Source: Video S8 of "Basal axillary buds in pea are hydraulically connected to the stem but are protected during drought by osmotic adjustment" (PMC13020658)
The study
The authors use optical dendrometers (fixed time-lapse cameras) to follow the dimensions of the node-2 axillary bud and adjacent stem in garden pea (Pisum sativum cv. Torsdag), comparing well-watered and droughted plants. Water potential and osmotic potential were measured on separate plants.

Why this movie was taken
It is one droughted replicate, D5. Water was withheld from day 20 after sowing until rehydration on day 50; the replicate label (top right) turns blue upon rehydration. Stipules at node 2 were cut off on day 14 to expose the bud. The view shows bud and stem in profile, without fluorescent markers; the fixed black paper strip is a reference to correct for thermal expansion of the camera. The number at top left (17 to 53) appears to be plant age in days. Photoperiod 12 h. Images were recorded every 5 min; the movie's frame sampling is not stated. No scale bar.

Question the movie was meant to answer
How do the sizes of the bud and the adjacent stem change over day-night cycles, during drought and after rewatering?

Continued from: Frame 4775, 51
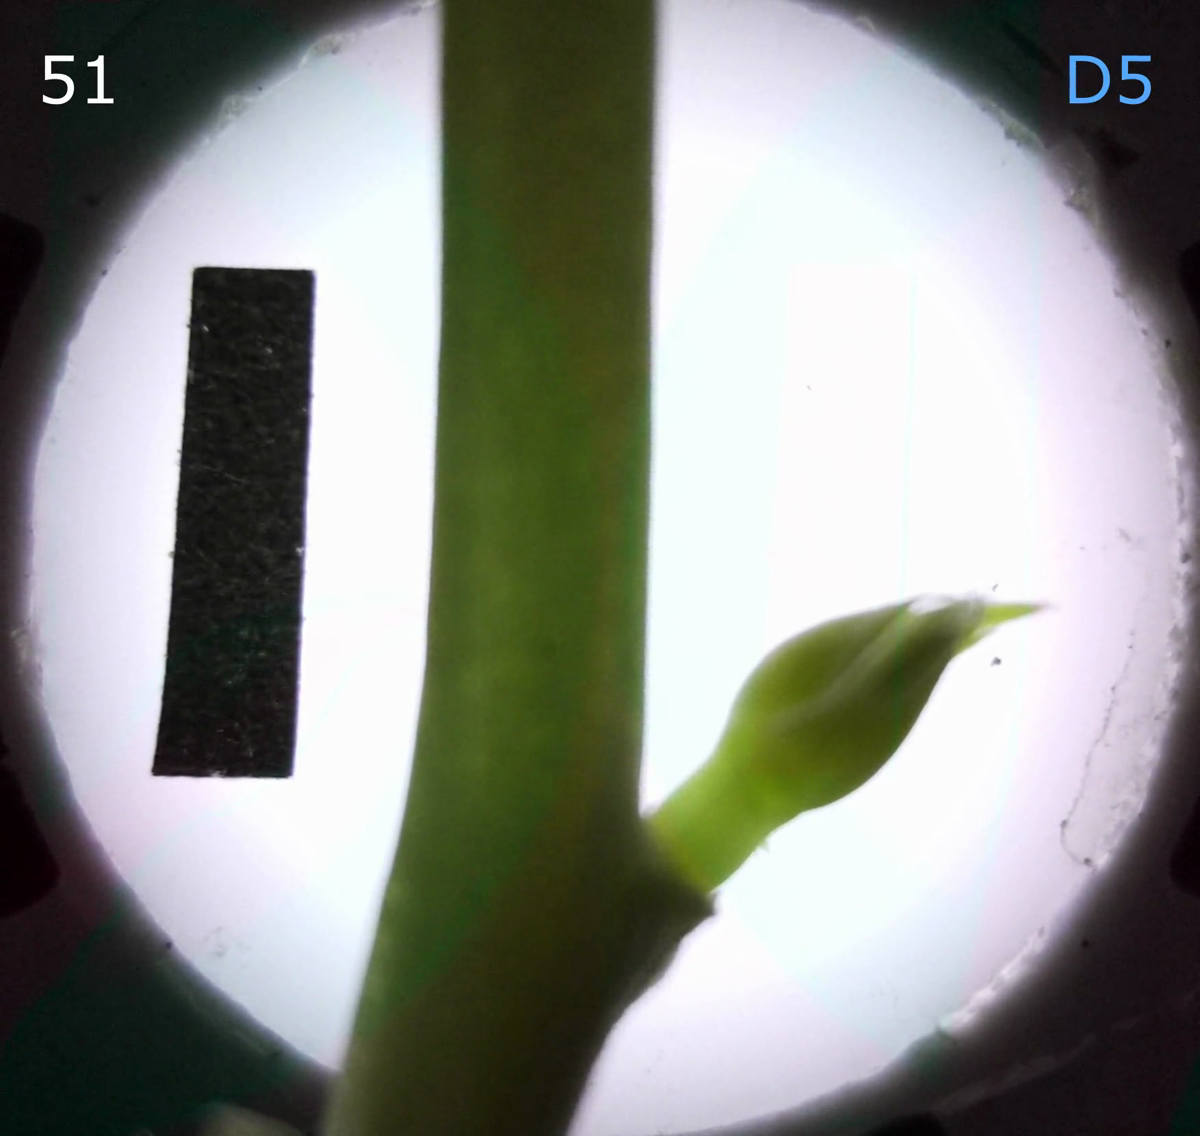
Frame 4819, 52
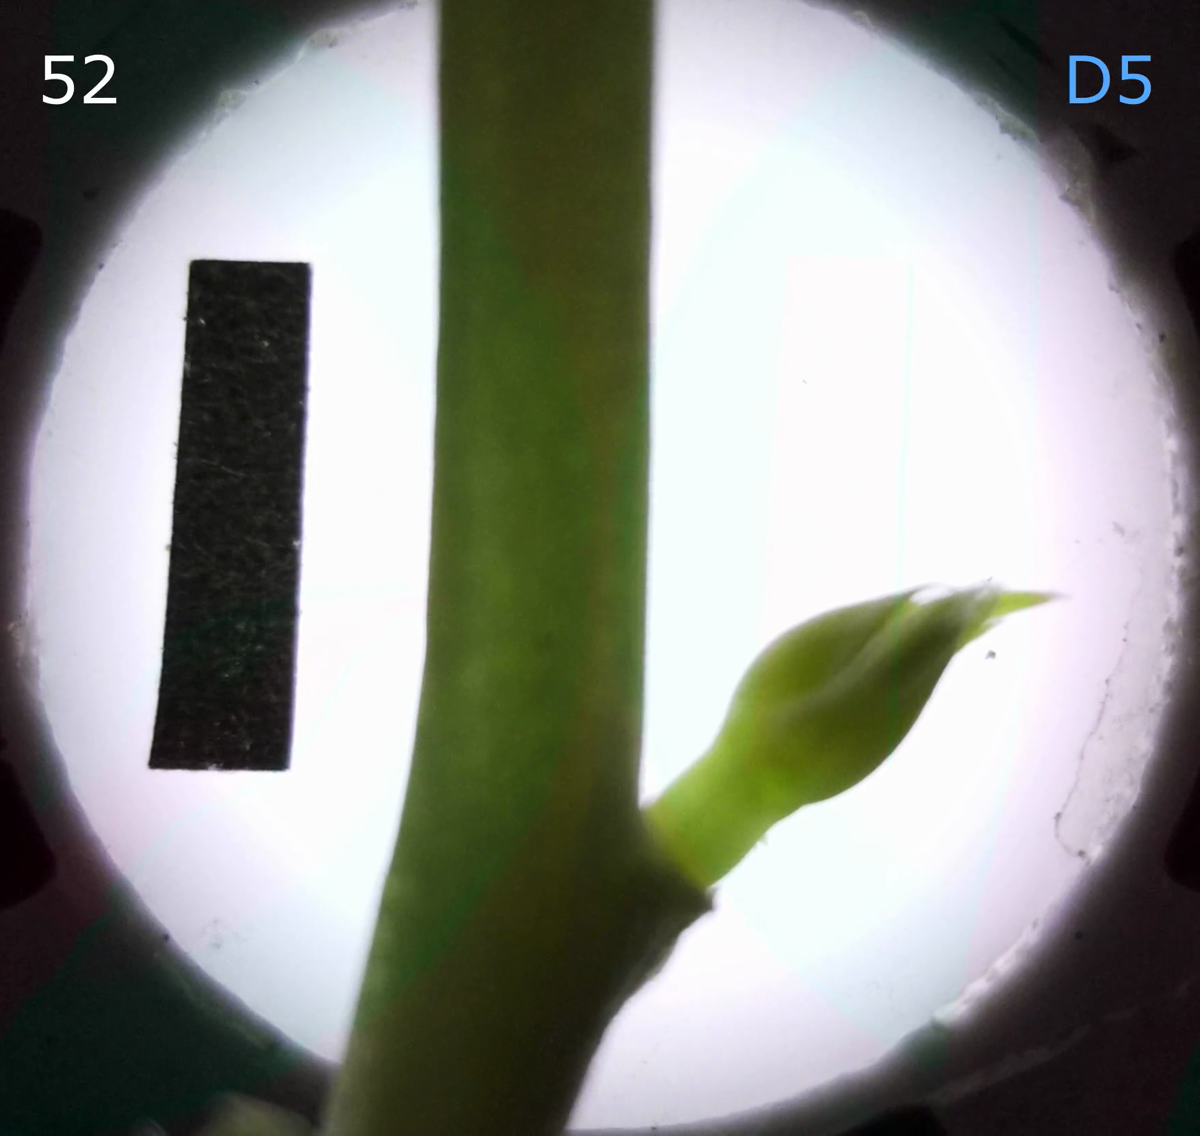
The bud keeps elongating into day 52, but much more slowly, and the stem has stopped losing water. The bud gains about 3% in length, most of it early, and then nearly levels off, with little change in girth or in the projecting leaf tip. Its apparent rise is mostly shared by the fixed strip, so the earlier lifting has largely ended.

The stem reaches its narrowest point early and then widens by about 1%. The turn comes as the warm, probably lit, half of the cycle gives way to the cool half, so slight refilling after transpiration falls is the likeliest cause. This fits the preceding narrowing being mainly a reversible daytime water loss, although the stem recovers only a small part of it.

The bud slows just as the stem stops drying, so falling stem water is an unlikely brake. Cooler tissue, less sugar after the lit period or a daily growth rhythm could each explain the slowing, but none can be tested here.

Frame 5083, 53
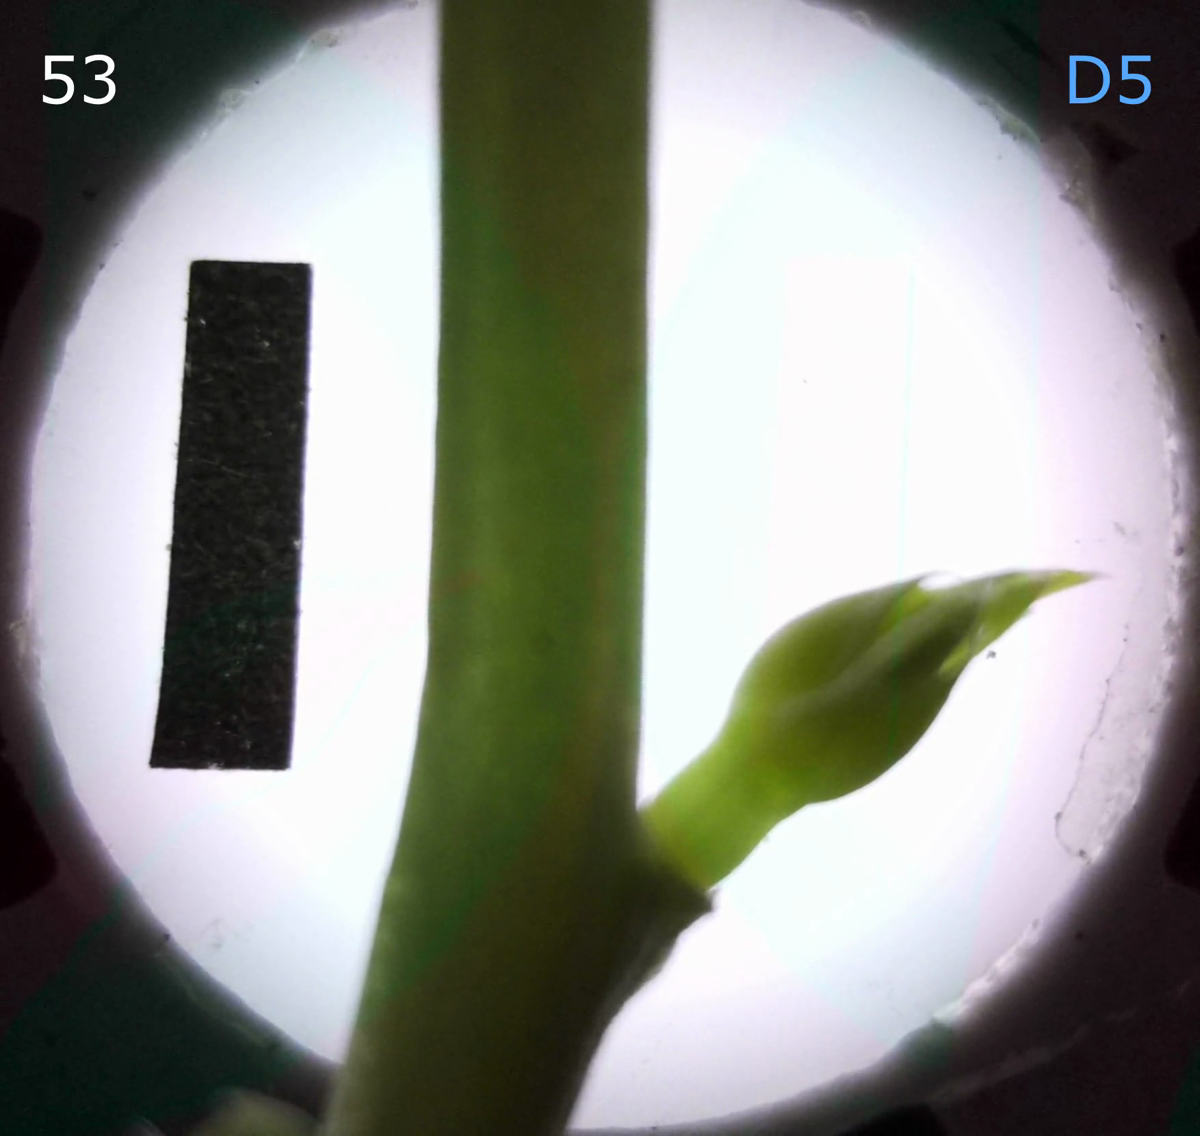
The bud continues its outgrowth into day 53 and is beginning to open at its apex, while the stem resumes a daily exchange of water. The bud lengthens by about 11% and its leafy middle gains about 4% in girth. Half of the lengthening comes in the warm, probably lit, half of day 52, with slow growth in the cool half before and after it. A smaller advance follows in the lit half of day 53, and length then levels off before the record ends. Growth is therefore pulsed and mainly by day, as in the early bursts, and it is weakening.

The projecting leaf tip has lengthened, and a small pale point beside it gradually separates from the bud's lower side, probably another leaf part unfolding as cells expand. Leaf expansion therefore now adds to axis elongation, although most leaves remain folded.

The stem narrows by day and regains part of this by night, a swing of 2–3%, and ends about 2% narrower, consistent with transpiration having resumed. Bud enlargement while the stem shrinks further supports growth beyond simple refilling, probably driven by turgor and yielding walls; whether rewatering also altered hormonal restraint remains untested.

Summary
Stem and bud share a xylem supply, but stem size mainly tracks tissue water, whereas bud size also reflects growth. On days 17–22 the bud was arrested. It then grew in bursts (days 22–25 and 28–30) separated by days of rest, while the unwatered stem widened by about 6% to a peak near days 31–33, so soil water probably still sustained turgor. From day 35 the stem's daily swing grew from about 1% to 3%. From day 37 its nightly peak also fell, and by day 50 it was about 15% below its maximum, probably as xylem tension drew water from cortex and pith. The bud enlarged until about day 40, and its leafy part then lost only about 2% in girth, although its narrow base thinned by about 15% from its early maximum. After rewatering the stem refilled within about nine hours, overshot, became translucent for a while, and shrank back. The bud then lengthened by about 60% by day 53 and began opening its apex. This indicates growth rather than refilling alone, probably driven by restored turgor, yielding walls and perhaps altered hormonal restraint.

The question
Largely answered for size. The stem shows a day–night rhythm: it narrows in one half of the cycle and recovers in the other, by under 1% before drought, 3–4% late in drought and 2–3% on days 52–53. The reference strip's width changes by only 0.1–0.4%, so the camera cannot explain the larger swings. The shrinking half is probably the lit one, judged from the daily thermal shift of the strip; light itself is not marked. The bud shows little reversible daily change, but its growth is timed. By day 53 the bud is about two and a half times its day-17 length, while the stem is about 5% narrower than on day 17. Water potential is not seen in the movie, so mechanism stays open.

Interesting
1. The stem overshoots after rewatering, transmits much more light for some hours, then settles back (days 50–51). The overshoot also occurs in droughted replicates D1, D2 and D4; the brightening is clear in D1, weaker in D4 and absent in D2. Closed stomata may allow overfilling, and root pressure may flood air spaces. The events are certain; the causes are guesses. In rewatered quinoa, root hydraulics recover before stomata reopen [PMC13467730]. Measure stomatal conductance, root pressure and air-space volume hourly.

2. Bud growth changes its time of day. The early bursts and the regrowth of days 51–53 fall mainly in the probably lit half, but from day 37 to day 40 the tip advances mainly at night, when the stem refills. Daytime water stress may then limit wall extension. The changes are small, so confidence is moderate. Shift the light period, or hold humidity high by day, and see whether night growth disappears.

3. Rewatering is followed by outgrowth larger than anything before it in this bud, and in D4 as well, but only modestly in D1 and D2. Buds of two well-watered replicates (W1, W2) grow at least as large without drought, mostly by day 38, so rewatering may release growth that drought had delayed. ABA, which accumulates in buds during water deficiency [PMC10400159], or damage to the unseen shoot tip could also matter. Measure bud ABA and sugars, inspect apices, and rewater plants with auxin applied to decapitated tips.

